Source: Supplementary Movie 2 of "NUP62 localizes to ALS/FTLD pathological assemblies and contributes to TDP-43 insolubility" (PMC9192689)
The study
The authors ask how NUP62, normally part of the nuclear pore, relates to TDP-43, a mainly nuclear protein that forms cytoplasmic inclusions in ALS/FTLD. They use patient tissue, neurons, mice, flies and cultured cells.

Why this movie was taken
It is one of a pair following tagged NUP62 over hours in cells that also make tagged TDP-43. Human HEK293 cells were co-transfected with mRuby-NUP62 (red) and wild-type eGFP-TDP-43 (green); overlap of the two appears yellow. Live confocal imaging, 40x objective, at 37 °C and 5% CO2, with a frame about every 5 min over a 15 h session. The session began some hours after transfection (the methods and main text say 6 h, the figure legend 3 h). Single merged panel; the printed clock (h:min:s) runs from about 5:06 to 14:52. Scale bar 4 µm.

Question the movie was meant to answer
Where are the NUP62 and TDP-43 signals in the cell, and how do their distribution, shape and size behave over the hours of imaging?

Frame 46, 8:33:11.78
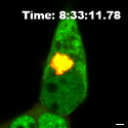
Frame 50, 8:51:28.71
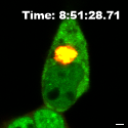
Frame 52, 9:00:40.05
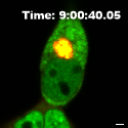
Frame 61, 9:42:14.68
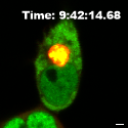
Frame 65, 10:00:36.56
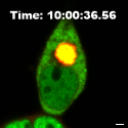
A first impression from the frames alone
A small NUP62-rich spot belongs to the nucleus and recurs beside a nucleolus for more than six hours. The spot is visible inside the nuclear outline at 9:14, beside a nucleolus at 10:51 and 10:56, in a notch between assembly and nucleus at 12:14, at the nuclear edge at 12:51, and in a notch again at 14:51. The notes add further sightings and show it carried by nuclear rotation, away from the assembly. Inference: one lasting structure turns in and out of the plane. It could be an envelope infolding filled with NUP62-rich cytoplasm, a NUP62 deposit on pores or inner membrane, or an intranuclear NUP62 condensate. In other cells, envelope invaginations can reach nucleoli. Two sightings lie directly between a nucleolus and the assembly, so physical coupling deserves a test. TDP-43 is not obviously enriched in it, unlike in the main assembly.

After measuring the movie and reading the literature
NUP62 spot, possibly in a nuclear envelope pocket
In one cell a small bright NUP62 spot appears again and again over more than six hours at the edge of the nucleus near a nucleolus; a droplet held in a pocket of the nuclear envelope would explain it best, but no membrane was labelled and one continuous object could not be followed.

The limits come first. This is one cell in one plane, with no membrane label. Whether every sighting is the same object, and whether nuclear rotation carries it, could not be tested.

The spot itself is real. In the red channel it was marked in 44 frames from 8:10 to the end. In 20 it is about as bright as cytoplasm or brighter, median 2.3 times; 12 of those 20 are compact, while 8 merge with cytoplasm or the assembly. Of 13 sharp red puncta in this cell, 11 are at this site, in five episodes. TDP-43 is not clearly enriched there, though green is slightly above its surroundings in some frames.

Position is less certain than it first seemed. Bright sightings fall at the rim and hazy ones inside, but the mask favours that result. In frames 54, 55, 76 and 77 the spot lies 2-4 µm inside the rim and apart from cytoplasm in the plane. In other frames it is joined to cytoplasm through a notch. All 44 sightings are within 3 µm of a nucleolus, only modestly closer than chance, and five dim frames go the other way.

I favour a pocket of the nuclear envelope, near a nucleolus, holding a small NUP62 condensate, at about 60%. A pocket can look like an open notch in one section and an isolated dot in another. Two further cells suggest such pockets: a Movie 1 neighbour without an assembly keeps a half-cytoplasm-bright spot by a nucleolus for over four hours, and one cell in Supplementary Fig. 5e has an intranuclear filament and dots containing NUP62 and a cytoplasmic TDP-43 mutant. Neither shows a bright condensate, so that part rests on one cell, and no other movie repeats it. Packed pores, passing granules and a truly nuclear body each remain possible. A link from assembly to nucleolus is not supported, because the spot is often away from the assembly.

The source passages, Fig. 5 and supplement pages that I opened do not describe the spot; the caption of Supplementary Fig. 5 and other pages stayed unopened. The nearest known work is the review of envelope tubes, which records their contact with nucleoli. Aggregates in clefts have been proposed for TDP-43, where lamin B1 did not support it. What is left as new is one long-lasting NUP62 spot in such a place: a new case of a known kind. Fast z-stacks with lamin B1 and a nucleolar marker would decide it.

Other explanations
1. NUP62 on clustered pores or inner membrane at a fold, no condensate (about 13%). For: peripheral position. Against: the rim shows no visible pore label in this cell. No test could separate it.
2. Unrelated cytoplasmic granules passing beside, above or below the nucleus (about 13%). For: small mobile granules occur (frames 31, 34-40); only five bright episodes with untracked gaps. Against: 11 of 13 sharp puncta at this site; 54, 55, 76, 77 are sharp with lower red around them.
3. Intranuclear NUP62 condensate by a nucleolus (about 11%). For: 54, 55, 76, 77 are isolated in-plane 2-4 µm inside; NUP153, a different nucleoporin, forms nuclear foci in Supplementary Fig. 5a. Against: nuclear red otherwise near zero; open notches in other frames.
4. Fragment of the main assembly (about 3%). For: first bright sighting lies between assembly and nucleus. Against: no clear TDP-43 enrichment; haze before frame 41.
Noise or repeated frames: excluded. Physical coupling of assembly to nucleolus: not supported; the spot is away from the assembly in 54-58 and 76-77.

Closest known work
Nearest: PMC9243388 (opened, passages), review of envelope tubes (nucleoplasmic reticulum): several groups found them associated with nucleoli, and p62/SQSTM1 (a different p62) clusters in genotoxin-induced ones. Same: infolding at a nucleolus, a protein concentrated inside. Left as new: a bright NUP62 spot in such a place over hours of live imaging, in 1 cell, pocket inferred.
PMC6657421 (opened): asks whether clefts house TDP-43 nuclear inclusions; its lamin B1 case did not support a surrounding membrane. Fixed human tissue, no NUP62 data.
PMC9733332 (opened, passages): NUP62-mCherry co-aggregates with TDP-43 fragments in HEK293T cells; also mentions irregular envelopes with nuclear poly-GR; no pocket-held NUP62 in the passages read.
Abstract only: PMC10308366 (cytoplasmic nucleoporin foci as condensates, C. elegans); PMC6351838 (tau-induced infolding).

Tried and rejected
Automatic detection mostly picked the nuclear rim; from a check I use only the depths of 54, 55, 76, 77, where the pick was the visible spot. A check crashed. The depth comparison is partly circular. Co-rotation and same-object tracking could not be run. Coupling of assembly to nucleolus rejected. Dependence on a TDP-43 assembly weakened by the Movie 1 cell. Bright spot not found in other movies (0 of 3).

